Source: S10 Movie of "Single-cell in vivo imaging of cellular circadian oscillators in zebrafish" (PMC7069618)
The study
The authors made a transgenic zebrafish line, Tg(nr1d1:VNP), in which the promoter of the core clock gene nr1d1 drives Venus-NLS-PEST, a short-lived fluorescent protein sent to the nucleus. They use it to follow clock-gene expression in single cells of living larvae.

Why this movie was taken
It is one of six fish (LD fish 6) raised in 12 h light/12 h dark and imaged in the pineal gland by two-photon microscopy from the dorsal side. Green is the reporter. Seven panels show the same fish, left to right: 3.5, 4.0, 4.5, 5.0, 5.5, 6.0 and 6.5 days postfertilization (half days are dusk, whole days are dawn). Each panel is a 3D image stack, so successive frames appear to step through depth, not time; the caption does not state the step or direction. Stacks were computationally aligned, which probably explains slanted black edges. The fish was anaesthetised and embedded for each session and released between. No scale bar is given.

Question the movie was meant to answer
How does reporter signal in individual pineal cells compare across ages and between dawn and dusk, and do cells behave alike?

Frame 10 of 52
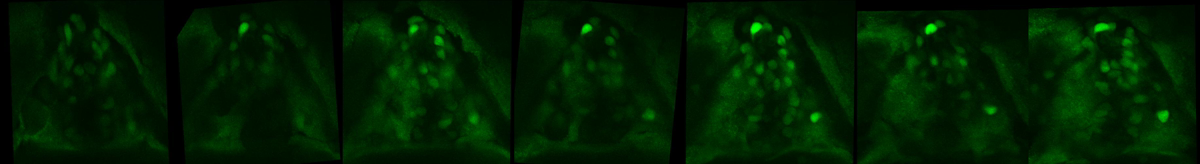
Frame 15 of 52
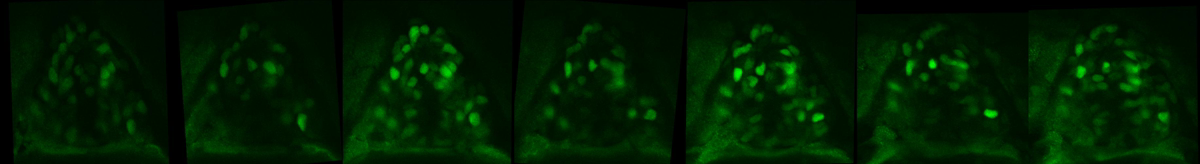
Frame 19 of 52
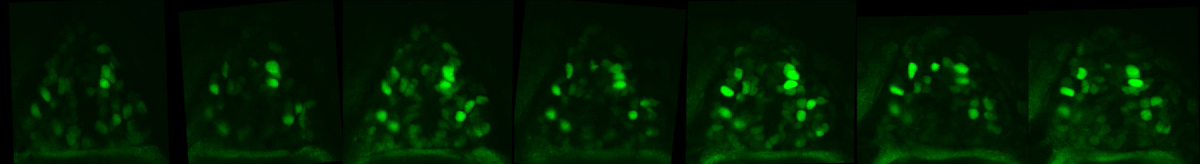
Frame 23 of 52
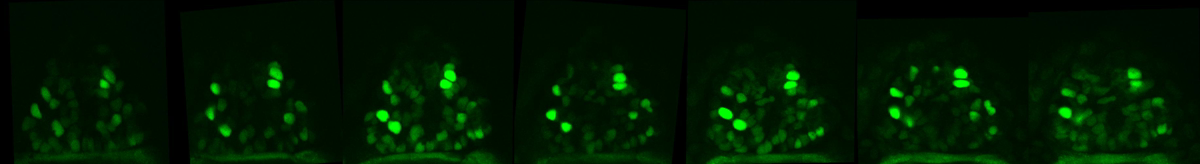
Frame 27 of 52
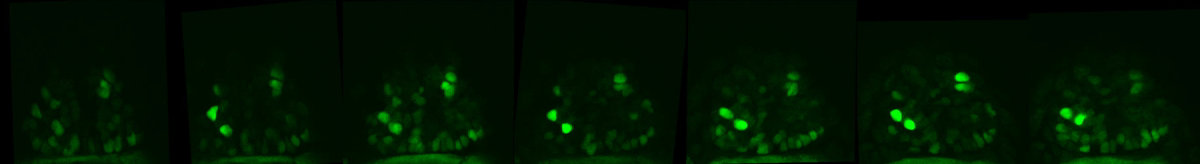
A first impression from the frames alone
Strong cells rise across the first sampled night, when most dim cells do not. Seen: the tip cell and the strong flank cells are clearly brighter at 4.0 days (dawn) than at 3.5 (dusk), about 1.7-fold for one unclipped flank nucleus in the earlier notes, while fewer dim nuclei are detectable at 4.0 than at 3.5. One session therefore changes in opposite directions in different cells, which a single change of laser power or gain cannot produce. Inference: a subset of cells switches on or amplifies nr1d1 output in a short window around 3.5 to 4.0 days, independently of the daily phase, possibly as one cell type matures.

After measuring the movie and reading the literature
Bright pineal cells brighten overnight while dim ones fade
Between dusk at 3.5 days and dawn at 4.0 days, 9 strong pineal cells of this zebrafish larva brightened about 1.7-fold while 14 of 17 other matched cells dimmed, a split that the source paper already plots for its six light-dark fish.

The tests that would settle the mechanism could not be run: this fish carries no cell-type marker, there is no session before 3.5 days or between dusk and dawn, and only display-scaled movies are available. The observation itself holds.

The pineal gland does not change as one unit over the first sampled night. Of 26 nuclei matched between 3.5-day dusk and 4.0-day dawn, all nine strong ones, at the tip, left flank, right medial pair and right base, brightened (median 1.74-fold), and 14 of the other 17 dimmed (median 0.70-fold). More than half of the detections, 33 of 59, could not be matched, some being skin speckle, and three of the other cells rose. A contrast change would brighten bright cells and dim dim ones, but nuclei of similar starting brightness went opposite ways (91 to 168, yet 89 to 84). Dividing by the largest plausible gain change, about 1.3, still leaves eight of nine up and 16 of 17 down. Choosing by dusk brightness alone gives the same answer (rho 0.65).

Later, most strong cells reach a plateau, many at the display ceiling, while the dim cells traced zigzag between high dusks and low dawns. This fits a developmental rise in some cells overriding the nightly fall. The rise goes on to 4.5 days where it can be measured, so a switch confined to this half-day is not shown.

One of four other distinct fish repeats it: in S5 all ten brightest matched cells rose, but only four of nine others fell, or seven of nine after correcting for brighter skin. S5 and S6 are pixel-identical as decoded, so they count once. One constant-dark fish showed no split. LD fish 3 was too blurred and the xops fish too clipped.

The paper already contains this. Fig 3c, which includes this fish, shows a bright subset climbing steeply from 3.5 to 4.0 days while most cells fall or stay flat. Fig 3f, from separately labelled fish, shows rod-like cells more than doubling in the same interval. The text describes some cells with rapid baseline increase and others with stronger oscillation. The first reader's idea of one cell type maturing is close to the authors' conclusion; that the strong cells here are rod-like remains inference, and some non-rod lines in Fig 3f also climb. The finding is real, already plotted, and scored low. The duplicated S5/S6 files are worth passing on.

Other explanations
1. Laser power, gain or display contrast. Against: similar-brightness nuclei diverge; split survives dividing by 1.3; power stated as 33-35 mW. As sole cause below 0.05; a modest gain change on top is possible.
2. Focus, tilt or alignment. For: panels are resampled and 33 of 59 detections went unmatched. Against: peak-plane values were used and risers and fallers sit at similar planes. 0.05.
3. Strong cells simply dawn-peaking. Against: most do not fall at the next dusk; the paper finds no phase difference between high and low baseline clusters (Fig 4d). 0.03.
4. Selection of cells bright at 4.0. Against: correlation with 3.5 brightness (rho 0.65). Inflates the p value only.
5. Response to the first imaging session. No unimaged control exists, so untested; would have to be cell-specific. 0.05.

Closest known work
PMC7069618 (opened; source paper) is the nearest: same fish in Fig 3c, same contrast, with rod-like cells identified in six separate xops fish. Left as new: only a cell-matched confirmation in LD fish 6 with a same-brightness control; no new biology.
PMC4958332 (opened, passages): pineal rods, cones and projection neurons are distinct types, rhodopsin-positive cells counted at 2 dpf; no clock reporter.
PMC4009245 (opened, passages): review of light-induced onset of the pineal clock; no single-cell nr1d1 trajectories in the passages read.
PMC5147766 and PMC3398033 (abstracts only): pineal clock or photoreceptor manipulation, not developmental reporter traces.

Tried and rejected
First automatic affine matching paired only 31 of 105 detections with 2-13 chance matches after shifts; replaced by landmark-guided matching, although it too put the rise (1.74) only in the brightest fifth in this fish, and showed no such gradient in S5, S7 or DD1. Whole-panel detection counts rejected because they include skin. S6 rejected as a replicate: pixel-identical to S5 once decoded. S7 and S11 rejected as quantitative tests (blur/alignment; clipping). An S5 pair with ratio 7.26 was dropped as a probable mismatch; keeping it makes 4 of 10 others rise. Tests that could not be run: raw 12-bit data, cell-type markers in this fish, sampling between or before the two sessions, and the remaining LD fish 4 and 5 (movie limit reached).

